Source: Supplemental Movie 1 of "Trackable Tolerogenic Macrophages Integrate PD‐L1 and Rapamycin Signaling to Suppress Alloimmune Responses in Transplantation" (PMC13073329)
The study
The authors modify RAW264.7 mouse macrophages with IFN-γ (to induce PD-L1) and an azido sugar (a surface tag for tracking), let them take up rapamycin-loaded PLGA nanoparticles, and test them in culture and in mice with skin grafts.

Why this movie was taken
It belongs to the culture tests of how the loaded cells handle their cargo under inflammatory conditions. The frames are labelled "LPS stimulation"; LPS mimics inflammation (2 µg/mL in the related drug assay; the dose here is not stated). Single panel: grey is the transmitted-light view of the cells; red is most likely DiI, the dye used to label the nanoparticles. A red ellipse drawn on the image marks one group of cells; the paper does not explain it, nor does it name the bright red oval bodies. There are 50 frames; no clock is printed and the interval is not given. Scale bar 20 µm (a second bar reads 29.2 µm).

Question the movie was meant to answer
Under LPS, where is the red nanoparticle signal relative to the cells, and does this change over time?

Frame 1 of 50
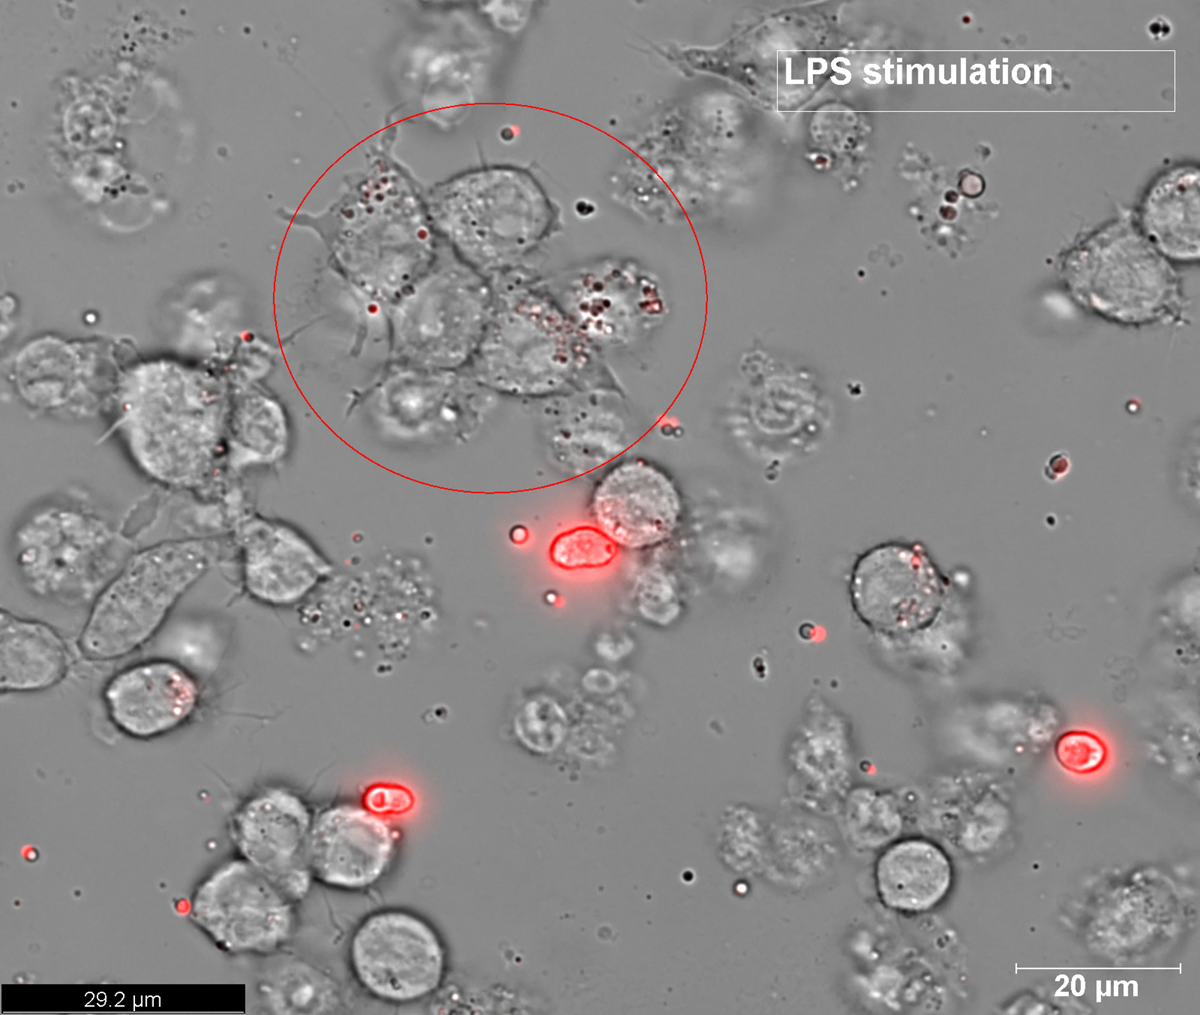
These are RAW264.7 macrophages, professional phagocytes that take particles into membrane-bound endosomes and phagosomes, which normally mature toward acidic, degradative lysosomes. Here the cargo is rapamycin-loaded PLGA nanoparticles, reported most likely by DiI. LPS is known to act through TLR4 to drive NF-κB signalling and to alter membrane traffic and the cytoskeleton, so the experiment asks whether inflamed cells keep their cargo, move it or release it.

At the start, cargo is unevenly shared. Several macrophages hold DiI in discrete puncta gathered to one side of the cell, as in the two loaded cells within the ellipse and the oval cell bearing fine filopodia, which fits storage in vesicles rather than dye spread through the cytosol. Many neighbours carry little or none. Some label already lies outside cells, on spherules of 1–3 µm, too large to be single nanoparticles and so probably aggregates or shed vesicles; its offset from some spherules may reflect drift between exposures.

Health is mixed too: smooth-edged, filopodia-bearing cells sit among granular, ragged ones that are probably dying or dead, a possible passive source of free label. The intensely labelled bodies, 5–8 µm long and some touching macrophages, could be dye-rich cell fragments, particle clumps or even yeast-like contaminants. One frame cannot show active release.

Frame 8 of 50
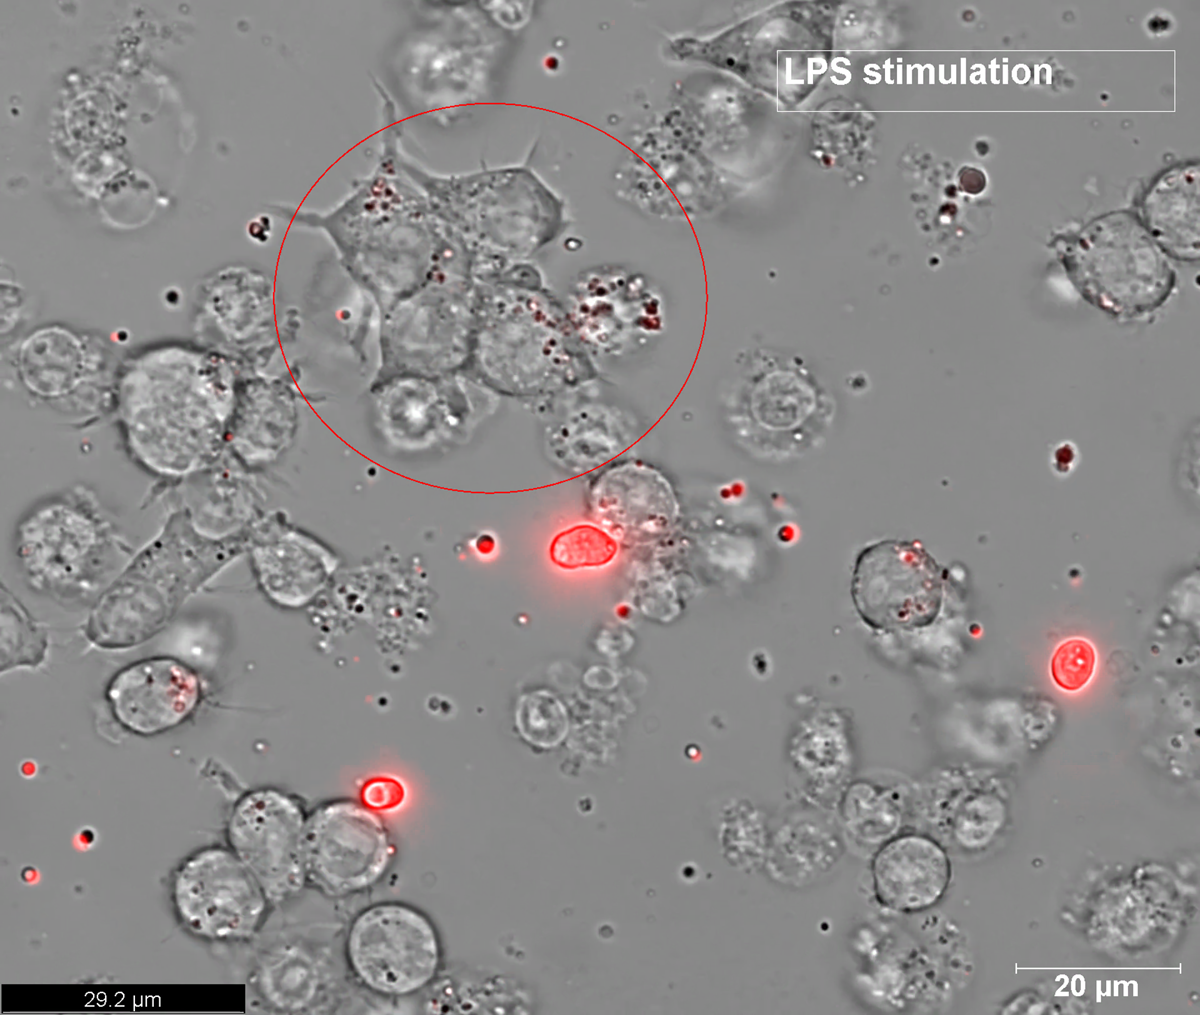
The living macrophages remodel their shape while keeping their cargo and moving some of it. Within the ellipse, the upper two cells become more angular, pulling out corners and spreading thin edges, as actin-driven protrusion and adhesion would produce. LPS is known to promote macrophage spreading [PMC4010488], but untreated cells in a companion movie reshape about as much, so this could be ordinary motility. One bright punctum moves about 4 µm along the upper left cell's inner edge toward the junction of the ellipse cells, where fainter puncta are also gathering. It travels at the cell edge rather than through the medium, which suggests vesicle transport, although carriage by the moving edge is possible. The other puncta stay clustered, some near the upper protrusion. The round loaded cell beyond the ellipse also keeps its puncta on one side, and I see no punctum leaving a cell.

Outside the cells, labelled spherules wander, probably by Brownian motion and fluid drift, so changes in their number near cells do not show release. Their dye offset varies as they move, supporting drift between exposures. One bright oval body floats about 10 µm and turns, whereas the two beside macrophages stay close, perhaps tethered, but are not engulfed.

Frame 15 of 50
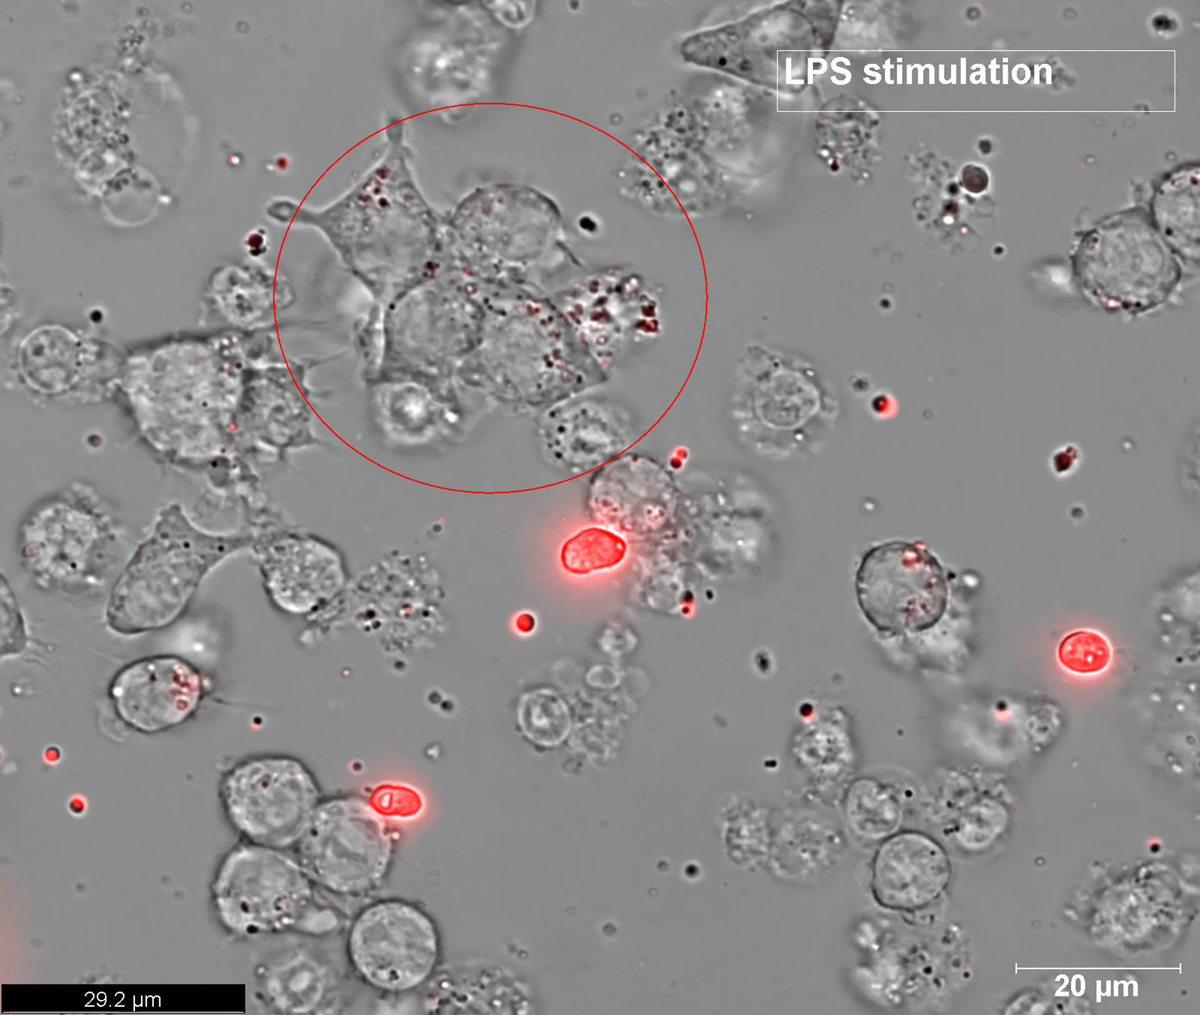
The macrophages are pulling in some edges while extending others, and their cargo stays with them. Within the ellipse, the upper right cell withdraws its corners and rounds up, whereas its loaded neighbour stays angular, with puncta still near its upper protrusion. Its spreading was therefore reversible, probably through shifting actin protrusion, adhesion and myosin contraction, rather than steady LPS-driven flattening.

The bright punctum moves on to the junction of the ellipse cells, now about 7 µm from its start, still slow and directed as transport within or along a cell would be. Faint label also appears over the upper right cell by frame 14, and a blurred body lies just outside its upper edge by frame 15. This could be cargo turning into view or out-of-focus material against the cell.

Elsewhere, the elongated macrophage shortens. In the trio below, one cell retracts its tail and rounds up, and another closes in on its partners. The round filopodia-bearing cell and the ragged loaded cell keep almost the same puncta, so even a probably dying cell is not visibly shedding label.

The large labelled spherule near the central oval body drifts through open medium without emerging from a cell, so free label here need not mean release. The oval body by the trio tilts, appearing longer and two-lobed, but remains outside the cells.

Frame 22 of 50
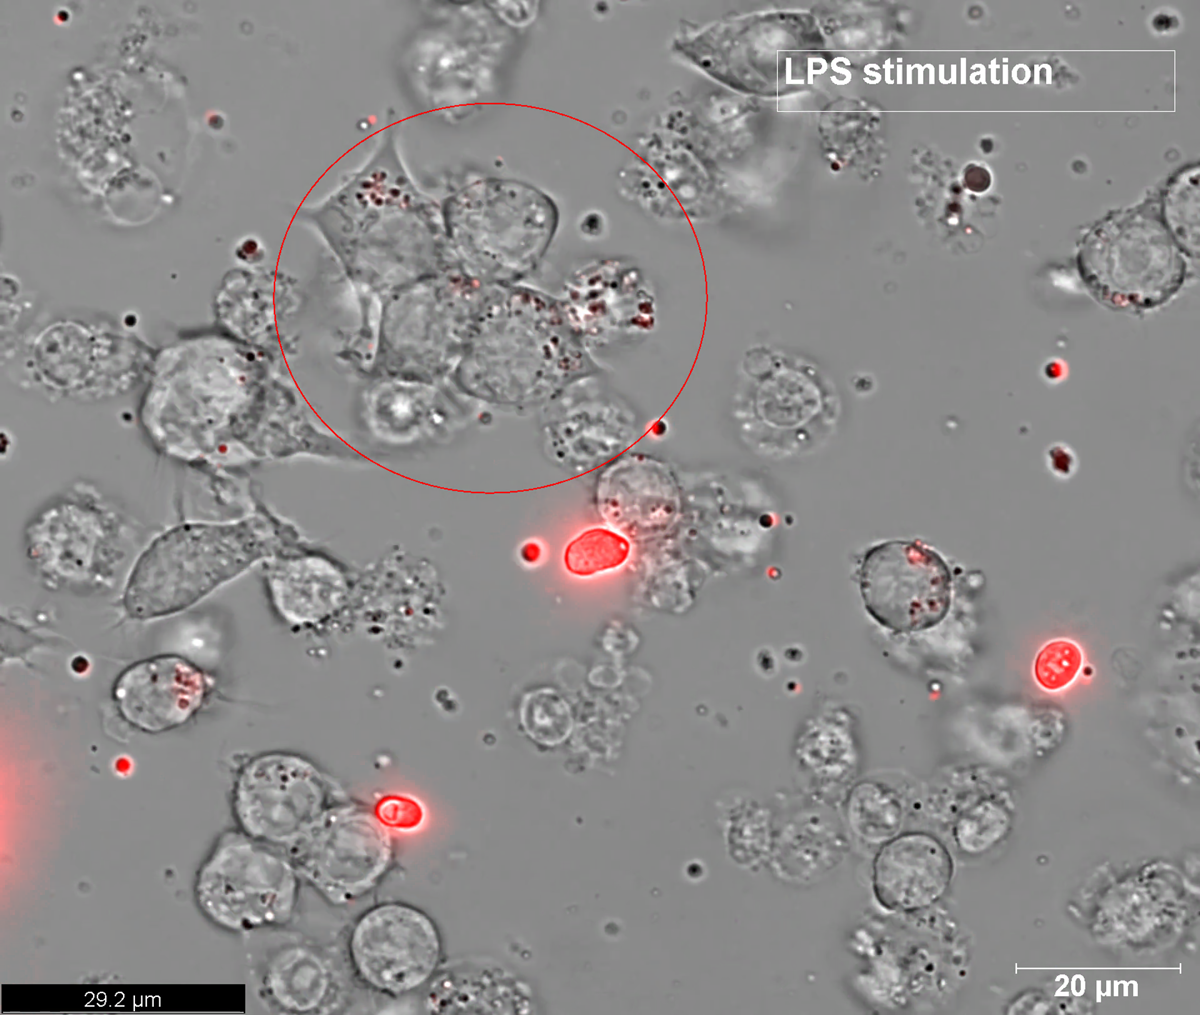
The macrophages are crawling and reshaping locally while their cargo stays aboard. Next to the ellipse, the small cell beside the large macrophage progressively sends out a tapering process and flattens behind it, while the elongated cell below draws up its rear and shifts its body into the neck linking it to its neighbour. Within the ellipse, the upper left cell withdraws its knobbed side process. Such unsynchronised advance and retraction suggests local control of actin, adhesion and contractility rather than one uniform response to LPS.

DiI puncta remain clustered near that cell's upper tip and on the same side of the filopodia-bearing cell, and a single punctum stays over the large macrophage. The bright punctum reaches the ellipse cells' junction by about frame 19, nearly 9 µm from its start, and stops there beside weaker puncta. Travel followed by arrest at a cell contact fits a vesicle carried along the cell and then held. The upper right cell keeps only faint label over its upper edge, with a weak blur just outside it, so whether that material is inside, on or above the cell is unclear. One focal plane cannot separate internal from surface-bound label.

The glow growing at the left margin is probably an out-of-focus bright body drifting in, not discharged dye. The ragged cell also keeps its label.

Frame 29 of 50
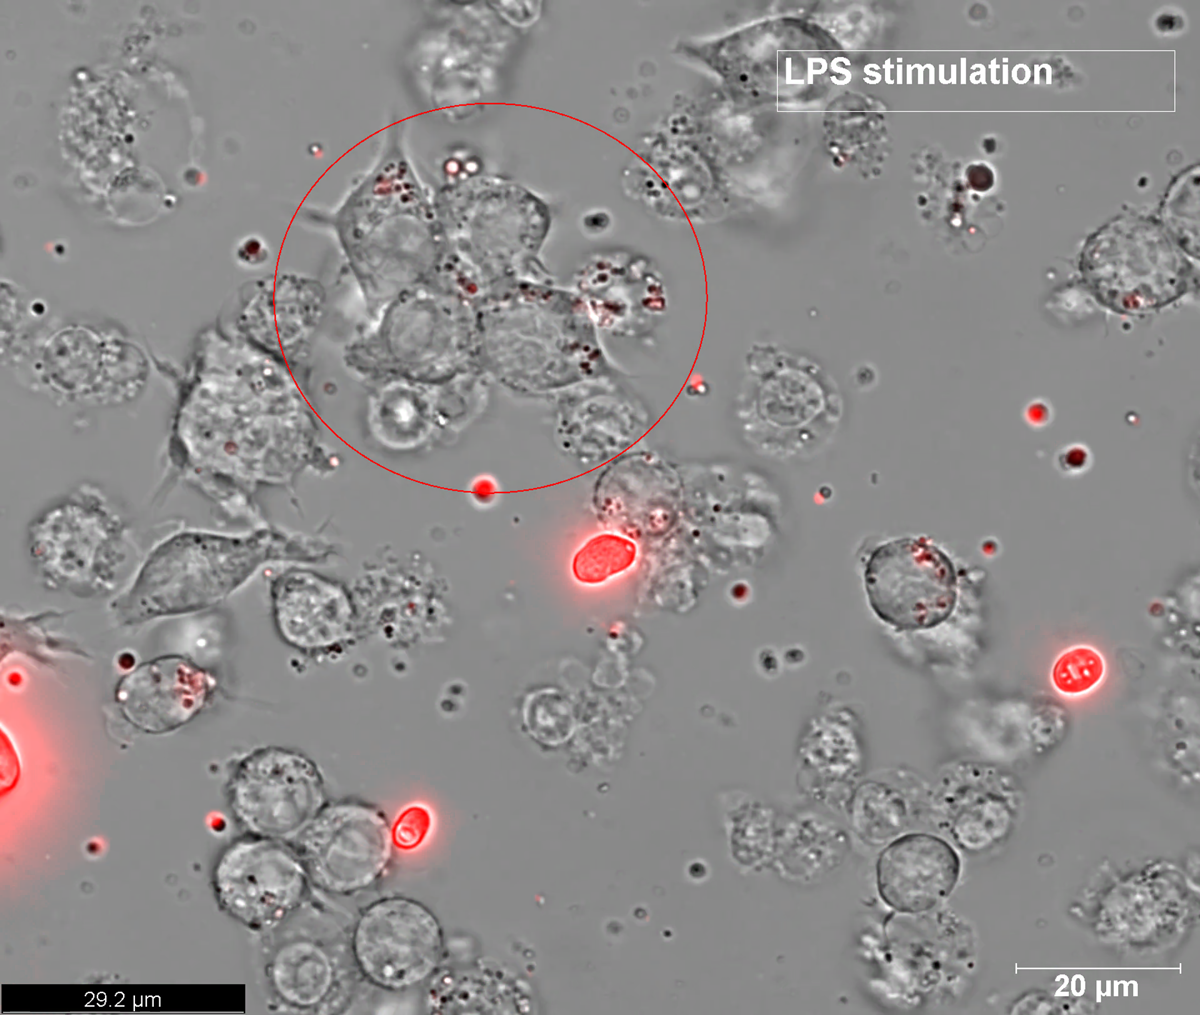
The macrophages keep trading one contact for another while holding most of their cargo. The process next to the ellipse first reaches farther, to about frame 26, then disappears; the large macrophage becomes angular with fine spikes, and the small cell behind it is no longer distinct, perhaps retracted or overlapped. Within the ellipse, the upper right cell regains corners and the lower right cell spreads an angular edge, so rounding was again temporary. Repeated cycles suggest switching between actin-driven protrusion and myosin-driven retraction.

DiI puncta still cluster near the upper left cell's tip. In the lower right cell they now form two groups, a row along the upper rim and a knot at the lower outer corner, as expected for vesicles sorted along the edge while the cell flattens. The bright punctum stays parked at the ellipse cells' junction.

Two labelled spherules appear at the upper right cell's outer edge, first as a blurred glow by frame 23 and sharp by frame 28. They sharpen where blurred material already lay, so drift or settling into focus is the simplest reading. Expulsion by this cell cannot be excluded, because faint label lay over the same side of it earlier, but no exit is visible.

The earlier left-margin glow is now confirmed as an incoming bright body. The trio's oval body pivots at the cell edge without being engulfed, consistent with a tether.

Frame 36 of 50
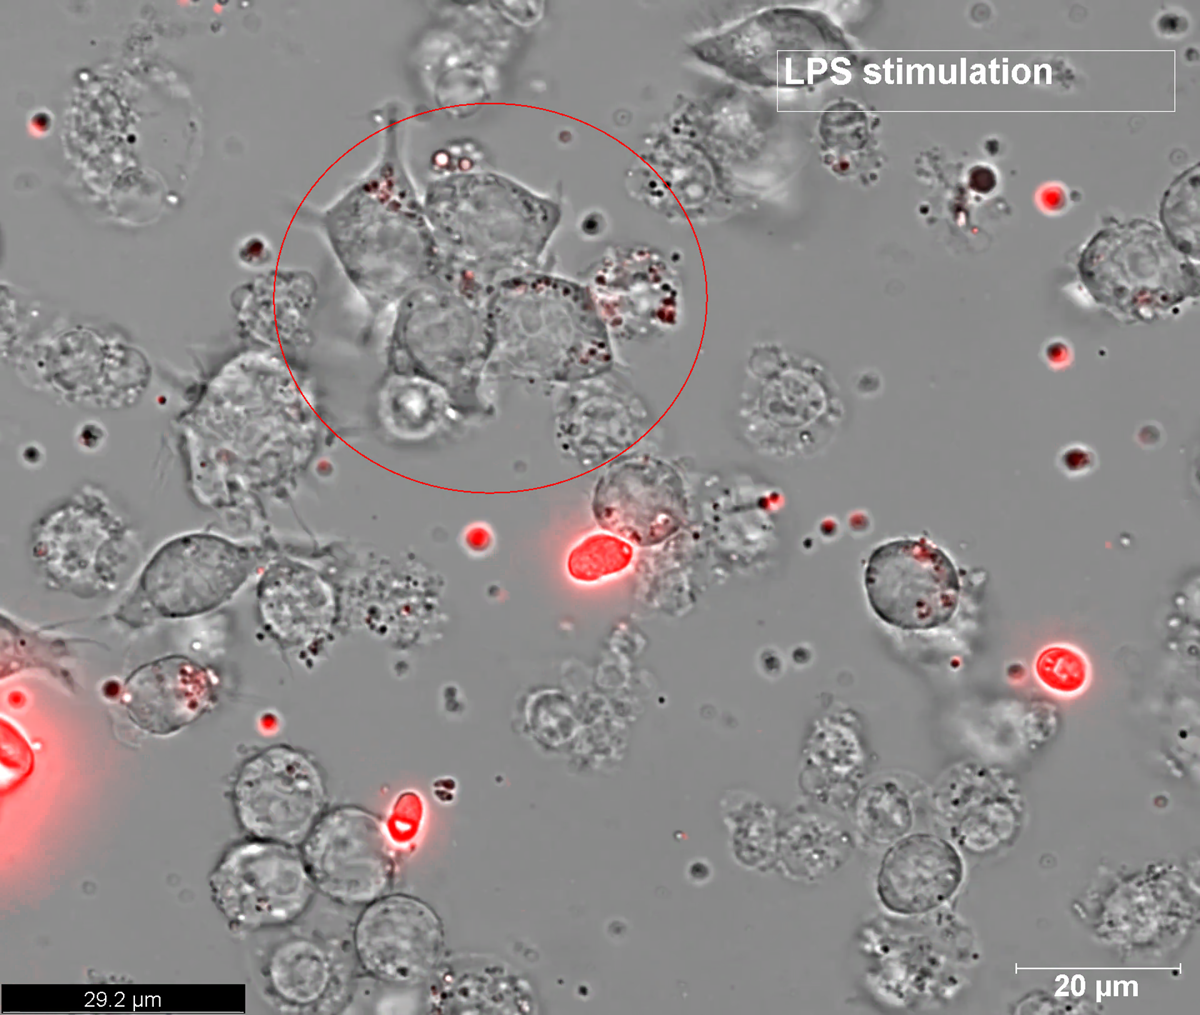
The macrophages are still redirecting their edges while most of their cargo stays put. Within the ellipse, the lower left cell withdraws its side process and grows a downward tail, while the upper right cell sharpens a corner, so protrusion switches direction within single cells, probably as actin assembly and adhesion shift locally. The large macrophage rounds up and then tapers again, and the elongated cell draws in its neck late in the interval.

DiI puncta remain below the upper left cell's tip, at the ellipse cells' junction and on one side of the filopodia-bearing cell, as expected for vesicles kept in place through shape change. The spherules at the upper right cell's edge have stayed there, which favours attachment over passing drift.

Free spherules jump between positions in the medium, and one now lies against a granular, probably dying cell. I see none emerge from a cell, so the label near that cell more likely arrived than left. The ragged loaded cell also keeps its cargo, but where it meets the lower right cell the label becomes a diffuse patch rather than sharp puncta. This could be defocus as the ragged cell shifts, or dye spreading within a degenerating cell.

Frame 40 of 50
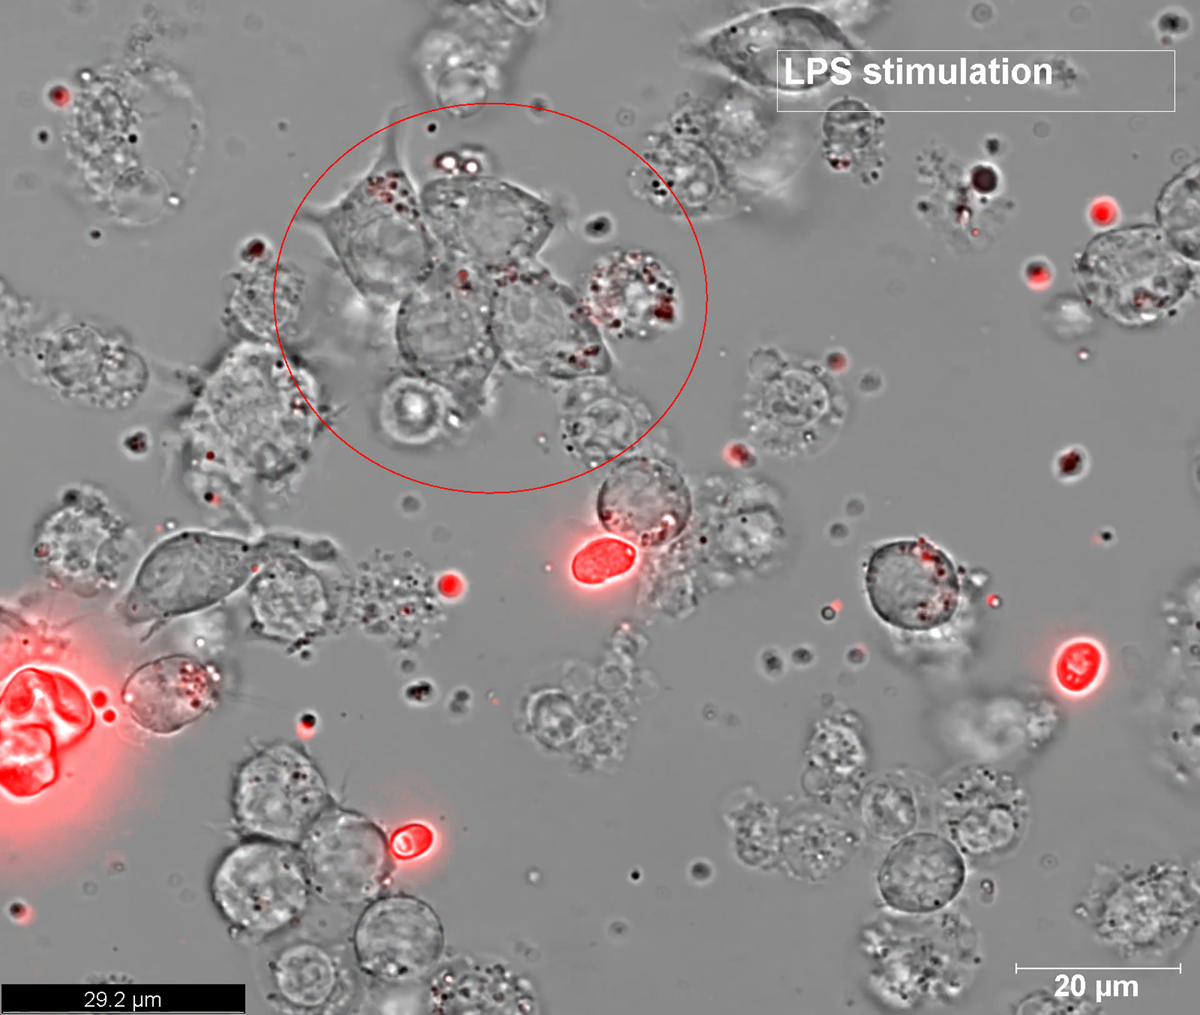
The ellipse macrophages are now mostly withdrawing, with their cargo still aboard. The lower right cell pulls in its upper outer corner and narrows, opening a gap beside the upper right cell, whose own corner blunts. This again fits local myosin contraction and loss of adhesion. DiI puncta remain at the tapered cell's outer side and near the upper left cell's tip. The elongated cell, which had been drawing in its neck, now thickens a blunt process over its neighbour, so that withdrawal was also temporary.

Spherule contacts are often brief: the one against the granular cell has gone, and the one beside the oval loaded macrophage leaves, returns and leaves again without any visible change in that cell's own puncta. Changing label at a cell edge therefore need not mean uptake or release.

The incoming bright body proves to be a lobed mass, its lobes close to macrophage size, perhaps heavily stained dead cells or aggregated particles. Its glow over the adjacent spread macrophage is probably stray light rather than transferred dye.

